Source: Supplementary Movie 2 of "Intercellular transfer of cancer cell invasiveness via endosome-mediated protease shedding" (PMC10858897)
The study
The authors work with cultured human cancer cells and study the membrane-bound, matrix-degrading protease MT1-MMP and the adaptor proteins TKS4 and TKS5, which are known from invadopodia (actin-rich protrusions that digest extracellular matrix). They ask where in the cell these proteins are found and what their localisation depends on.

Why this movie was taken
It is a live drug-addition experiment. The cells are MDA-MB-231 breast cancer cells stably expressing TKS5-GFP and mCherry-MT1-MMP; the greyscale signal shown is TKS5-GFP. SAR405 inhibits the class III PI3-kinase VPS34, which makes the endosomal lipid PtdIns3P. In this experiment the drug (6 µM) was added after 3 min. Both panels show the same field from the same image stacks. Upper panel: maximum projection of the apical slices 4-33, labelled endosomes, also containing cytosol. Lower panel: maximum projection of the two most basal slices 1-2, labelled invadopodia. One stack per minute, printed clock 0 to 15 min. Scale bar 5 µm.

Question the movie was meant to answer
What happens to the TKS5-GFP signal in the apical and in the basal slices over time when SAR405 is added?

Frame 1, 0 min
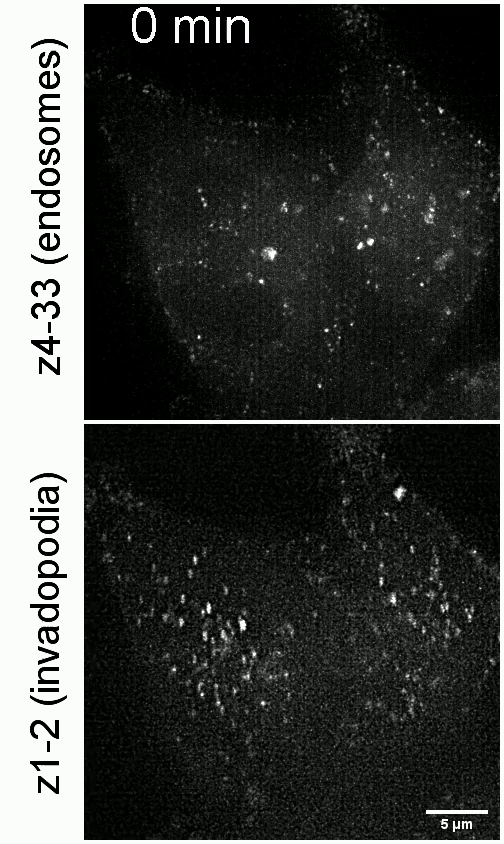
Before any drug, these MDA-MB-231 cells hold TKS5-GFP in two membrane-associated pools plus a faint cytosolic one. TKS5 is a scaffold: its SH3 domains bind actin regulators and other partners, and its N-terminal PX domain binds phosphoinositides, reported to include PtdIns3P and PtdIns(3,4)P2. In the apical slices, TKS5 sits on scattered puncta and a few larger bodies about 1 µm across, some uneven or faintly ring-like, as expected for protein on the limiting membrane of endosomes; a dim haze fills the cytoplasm around them. In the basal slices, many short, bright spots cluster under parts of the cell body, consistent with invadopodia pressed against the substrate. MT1-MMP is known to travel through late endosomes to invadopodia, so TKS5 could act at both ends of that route, but MT1-MMP is not shown here.

SAR405 will stop VPS34 from making PtdIns3P, while phosphatases, kinases and turnover should use up what is already there. If PtdIns3P holds TKS5 on endosomes, the apical puncta should fade, probably into the cytosol. The basal spots test whether invadopodia depend on the same lipid or on other anchors, such as PtdIns(3,4)P2 and actin-linked partners.

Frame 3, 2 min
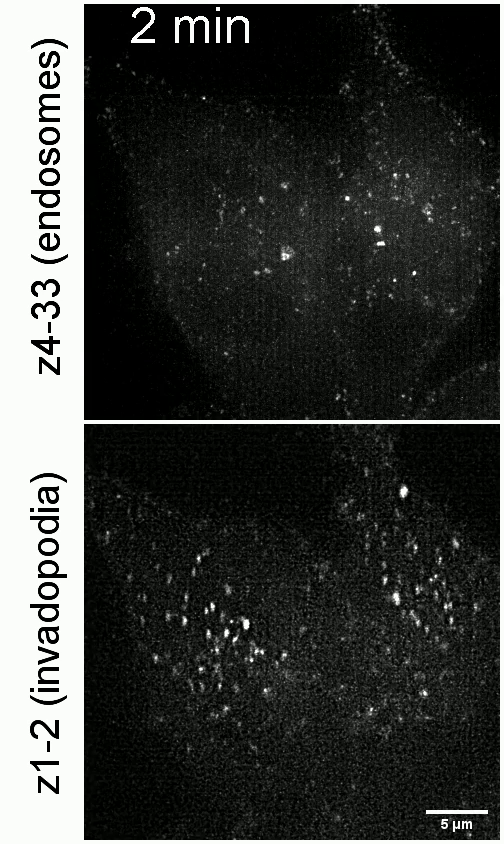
Still without drug, the cells keep TKS5 on both pools, and the two behave differently. The apical TKS5 carriers are mobile: the large body near the cell centre shifts by about a micrometre, two bright neighbours change their orientation to each other, and many small puncta cannot be matched from one minute to the next. This fits endosomes being moved, probably by motors on microtubules, with TKS5 riding on their membrane. The large body now looks like an uneven ring or cluster, which supports patches of TKS5 on an endosome's limiting membrane, or several small vesicles packed together.

The basal spots largely keep their arrangement beyond a small common shift, as expected of invadopodia anchored by actin and adhesion to the matrix.

Some apical structures, including the large body, already look a little dimmer, probably from movement or bleaching. Only a broader, sustained loss after 3 min should therefore be credited to VPS34 inhibition.

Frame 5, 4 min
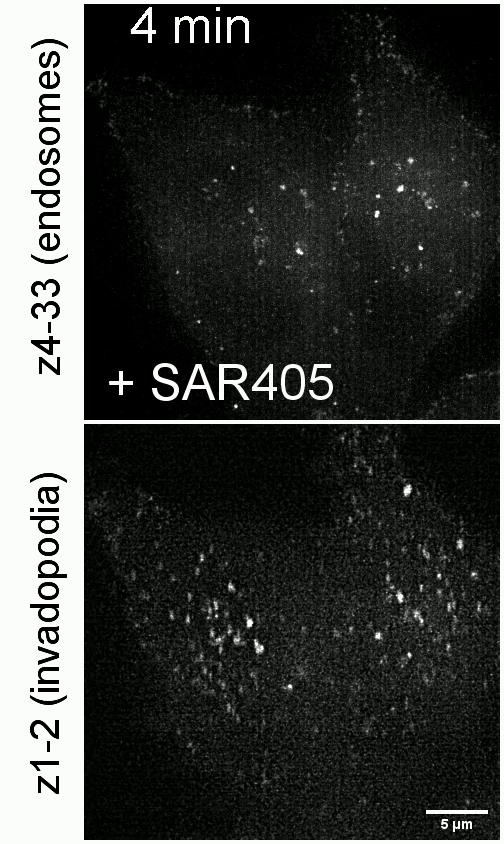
Within the first minute of SAR405, the cells already begin to lose TKS5 from their fainter endosomes, while the brightest ones keep it. Countable apical puncta fall by about 30% from 3 min, after staying nearly constant for the three minutes before drug, and their summed signal drops by about a quarter. Bright carriers remain in the neighbouring cell region and keep moving as they did before. On the large central body, TKS5 is now concentrated in a bright spot at one side with a dimmer patch beside it. This was already under way at 3 min, so it is probably domain rearrangement or vesicles shifting in the cluster, not a drug effect. The cytosolic haze has not clearly risen.

So early an onset is plausible: another VPS34 inhibitor, VPS34-IN1, disperses a PtdIns3P probe from endosomes within 1 min (PMC4209782). Endosomes holding more lipid or more TKS5 would stay visible for longer.

The invadopodia keep their arrangement, but the main cluster dims by about a fifth. The basal slices also catch slightly more haze and a spot directly beneath a bright apical endosome, so a small focus shift is likelier than a loss of TKS5, though one frame cannot settle it.

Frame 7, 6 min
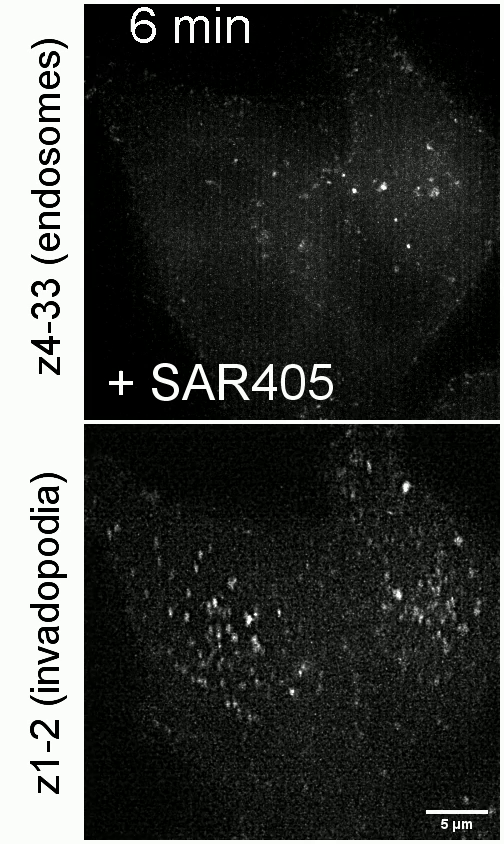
By the third minute of SAR405, TKS5 is thinning on endosomes throughout, fastest in the central cell. The punctate apical signal is about half its 3 min level overall and about 40% of it in the central cell. The large central endosomal body lost its bright spot by 5 min and is now a dim patch, and most small puncta around it have faded. Several carriers in the neighbouring cell region stay bright and keep moving; one, if followed correctly, has travelled about 2.5 µm toward the border with the central cell. The loss now exceeds the dimming seen before drug, probably as PtdIns3P is consumed without replacement, with larger stores or other anchors holding TKS5 on some endosomes. The cytosolic haze does not rise but fades slowly, as it did before drug, so some bleaching contributes.

The invadopodia keep their TKS5. Most bright basal spots can still be recognised, and the main cluster stays near its slightly lower 4 min level while the endosomes go on losing signal, so bleaching alone cannot explain the endosomal loss. One basal spot that disappeared after 4 min lay directly under a bright apical carrier, so it was probably a low-lying endosome that moved away, not a lost invadopodium.

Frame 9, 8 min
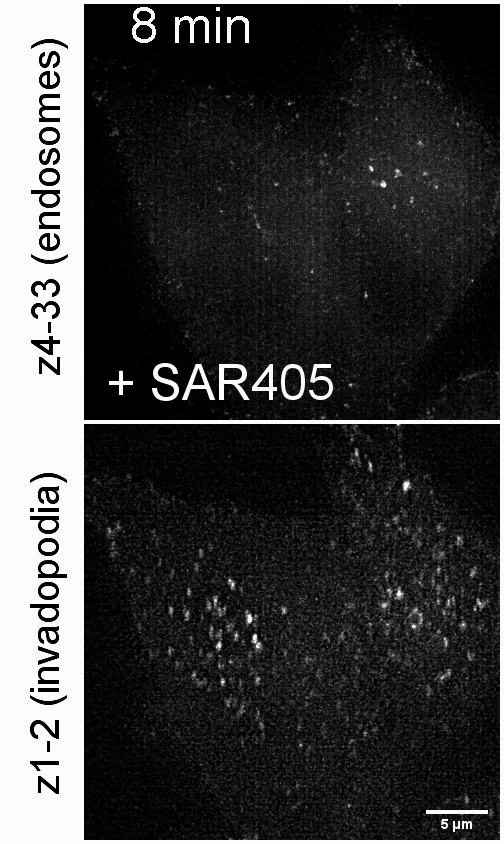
Between the third and fifth minute of SAR405, the cells lose much of the TKS5 still on their endosomes: the punctate apical signal falls to about a third of its 3 min level, and to about a fifth in the central cell. There the remains of the large body and its dim neighbours fade into the background, leaving a few faint specks. The neighbouring cell region keeps a small group of bright, shifting carriers, but fewer than at 6 min. This sustained loss fits TKS5 detaching as PtdIns3P runs down, with the last carriers perhaps holding larger stores. The cytosolic haze has not risen, though the released protein could be too diluted to see.

Both invadopodia clusters hold about the same number of spots and signal, so most of their TKS5 does not need continued VPS34 activity on this timescale. A spot in the neighbouring cell's narrow extension is now clearly brighter than before drug, so TKS5 can probably still accumulate at single sites. Two basal spots near the cell centre vanish by 7 min; one lay beneath a fading apical patch, so it was probably a low-lying endosome. A basal ring about 1 µm wide at 8 min includes two spots that have kept their place since before drug, so it is more likely a group of invadopodia than an endosome.

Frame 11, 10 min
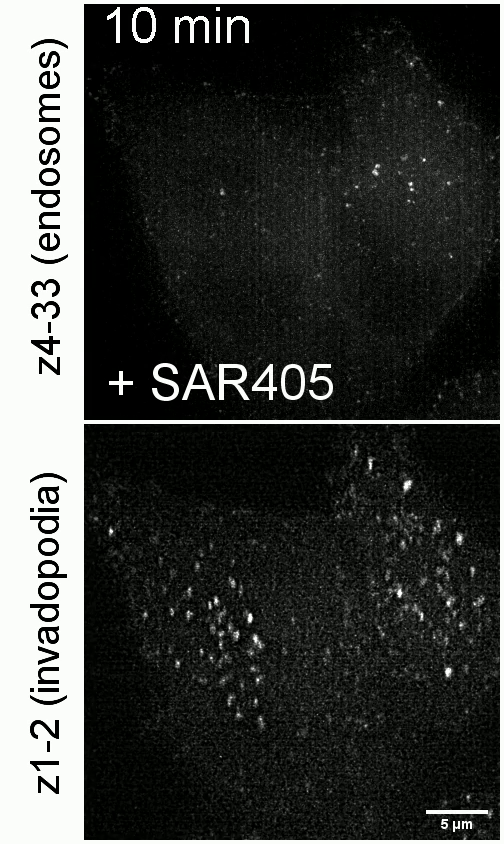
The endosomal loss slows by the seventh minute of SAR405. The central cell has only about a tenth of its 3 min punctate TKS5 left, whereas the neighbouring region still holds about 40% and does not decline further between 8 and 10 min, with a handful of carriers still moving. These may keep PtdIns3P that has not yet been consumed, or use another anchor. In the central cell, two apical puncta brighten at 9 min; by 10 min one is gone and the other is weaker. Both lay directly above basal spots, so they could be endosomes visiting invadopodia or the upper ends of invadopodia, and they are too brief to count as recovery. The cytosolic haze still does not rise.

The basal ring has opened up: its two long-lived spots stay in place, while the third fades. An uneven apical body appears above them at 9 min and is replaced by small puncta at 10 min, probably endosomes passing over invadopodia.

The invadopodia recover the brightness they had before drug in both clusters, although VPS34 remains inhibited. This supports a focus shift as the cause of the earlier dip. A loose streak near the neighbouring cell's lower border becomes one compact spot nearly three times brighter, which suggests an invadopodium gaining TKS5, though a low-lying endosome is possible.

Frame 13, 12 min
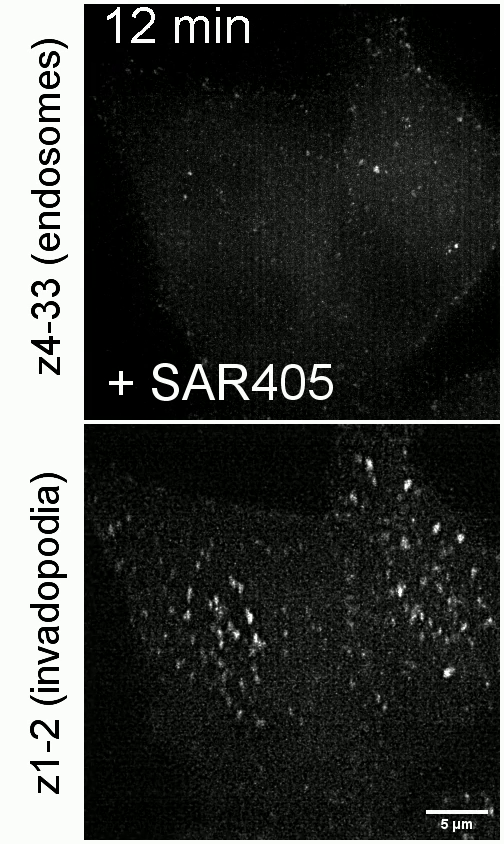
The endosomes change little in TKS5 between the seventh and ninth minute of SAR405. The handful of carriers in the neighbouring region dwindles through 11 min to one clearly bright punctum and a few faint ones at 12 min, but the summed signal falls only slightly. With so few moving carriers left, this may be fluctuation rather than a further loss. The haze still fades slowly and does not rise.

Several remaining apical puncta may not be free endosomes. Two specks in the central cell lie directly above basal spots, as does the fainter of a pair near the neighbouring cell's lower border, so they may be structures spanning both sets of slices, or basal light spilling upward. The brighter member of that pair lies almost 1 µm to the side and is more likely an endosome.

The compact basal spot beneath the pair keeps its place and brightness while the apical puncta above it rearrange, as expected of an anchored invadopodium. The spot in the neighbouring cell's extension goes on brightening, by about a third in these two minutes. Both invadopodia clusters persist, with many spots recognisable at every minute. Some dim and others brighten, suggesting individual turnover rather than general detachment.

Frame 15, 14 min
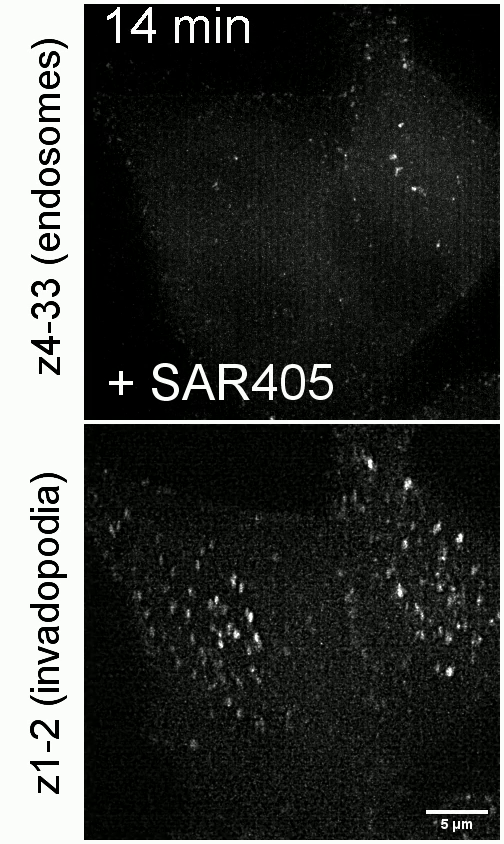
A small set of endosomes in the neighbouring region still carries TKS5 eleven minutes into SAR405. Four or five bright puncta are visible there at 14 min, compared with one at 12 min, and they appear over two frames. This is probably carriers moving or regrouping rather than renewed recruitment, and it shows that a residue persists, perhaps on leftover PtdIns3P or another anchor. Overall, the punctate apical signal remains at about a third of its 3 min level, with no rise in the haze.

In the central cell, the 12 min specks give way to two others, again above basal spots, so they could be the upper ends of invadopodia or basal light spilling up.

Both invadopodia clusters keep recognisable spots at about their brightness before drug. The compact spot near the neighbouring cell's lower border stays in place while the apical pair above it is lost, leaving one punctum about 1 µm to its side. That fits an anchored invadopodium better than an endosome, and supports TKS5 being held there independently of ongoing VPS34 activity.

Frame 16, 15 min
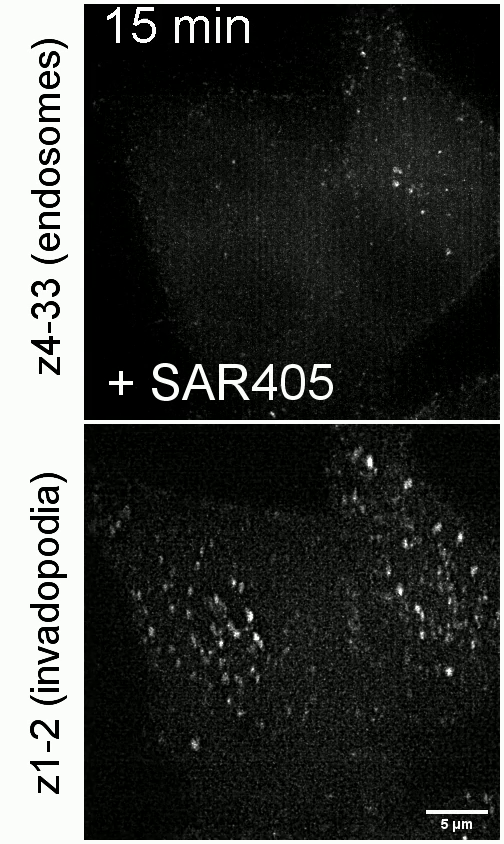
Twelve minutes into SAR405, the cells keep TKS5 at invadopodia but have lost most of it from endosomes: the punctate apical signal is about a quarter of its 3 min level, with almost none left in the central cell. The neighbouring region's residual carriers are rearranged and somewhat dimmer than at 14 min, so their reappearance was not the start of recovery. An apical punctum now lies directly above the compact spot near the neighbour's lower border. About a third of the remaining apical puncta overlie basal spots, more than chance predicts, so not all residual apical signal need be endosomal.

Both invadopodia clusters persist. About three quarters of the bright basal spots present at 3 min still have a spot at their place. A few brighten while others dim, consistent with individual turnover, and one bright spot has appeared outside the central cluster, either a new invadopodium or a low-lying endosome.

Overall, this supports endosomal TKS5 depending on continued VPS34 activity, probably through PtdIns3P, while invadopodial TKS5 is held differently, perhaps by PtdIns(3,4)P2 and actin-linked partners. The lipid itself is not shown. The haze fell by a quarter to a third over the movie, probably by bleaching, which could hide released protein, so its destination remains unresolved.

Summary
MDA-MB-231 cells keep the scaffold TKS5 in two places: on mobile endosomes, and at invadopodia held against the substrate. Before drug (0-3 min), apical carriers shift by about a micrometre per minute, while basal spots keep their arrangement. SAR405 stops VPS34 from making PtdIns3P, so existing lipid should be used up without replacement. At 4 min the bright endosomes still hold TKS5, but about 30% of countable puncta have already faded. The punctate apical signal is about half its 3 min level at 6 min, a third at 8 min and a quarter at 15 min. The central cell loses nearly all of its share; the neighbouring cell keeps about a third, on a few carriers that fluctuate in number. Both invadopodia clusters remain throughout. They dip by about a fifth at 4-8 min, probably through a focus shift, then return to their earlier brightness with the drug still present. The simplest model is that TKS5 binds endosomes probably through PtdIns3P, whereas invadopodia hold it by other means, possibly PtdIns(3,4)P2 and actin-linked partners. Mutating the TKS5 PX domain abolishes binding to both lipids (PMC10866687), so the model needs different lipids or extra anchors at the two sites. The cytosolic haze fades slowly and never rises, so where the lost TKS5 goes is unresolved.

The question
After SAR405, about two thirds of the punctate apical TKS5-GFP signal is lost within five minutes, while basal invadopodia keep theirs for all twelve minutes of treatment. Compare 0 and 3 min with 8, 12 and 15 min. About three quarters of the bright basal spots at 3 min still have a spot at their place at 15 min. Both panels come from the same stacks, and the haze falls by only a quarter to a third, so bleaching contributes but cannot explain the endosomal loss. A companion movie (Supplementary Movie 1) supplies the vehicle control: TKS5 puncta dim by about 30% from 3 to 15 min in DMSO but by about 75% in SAR405, while MT1-MMP-positive endosomes remain in both. TKS5 therefore leaves endosomes that survive. The cause is only partly answered: no PtdIns3P probe is shown, and this movie is one field. A few apical carriers remain, and some residual apical signal overlies basal spots. Twelve minutes also cannot exclude a slower effect on invadopodia.

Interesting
First, two fixed basal spots gain TKS5 during SAR405. One in the neighbouring cell's narrow extension brightens about threefold between 4 and 13 min; another near that cell's lower border condenses from a loose streak and brightens nearly threefold between 8 and 10 min. Both stay bright to 15 min. TKS5 may still assemble into invadopodia without VPS34 activity. Confidence is moderate: a bright spot beside the first does not brighten, which argues against focus, but other adhesive structures are possible. Test with an actin or cortactin marker, labelled matrix and a vehicle control.

Second, a few endosomes in the neighbouring region keep TKS5 long after the central cell's have faded. They may retain PtdIns3P or use another anchor, such as MT1-MMP-associated proteins. The residue is clear; the cause is a guess. Image TKS5 with a 2xFYVE probe and MT1-MMP, and test PX-domain mutants.

Third, the basal slices also hold faint puncta near the cell centre, between the two clusters, and these fade by roughly two thirds over the movie while the clusters persist. They are probably low-lying endosomes, so the two pools may respond differently even within the same slices. Confidence is moderate; imaging basal TKS5 together with MT1-MMP or an endosome marker would test it.

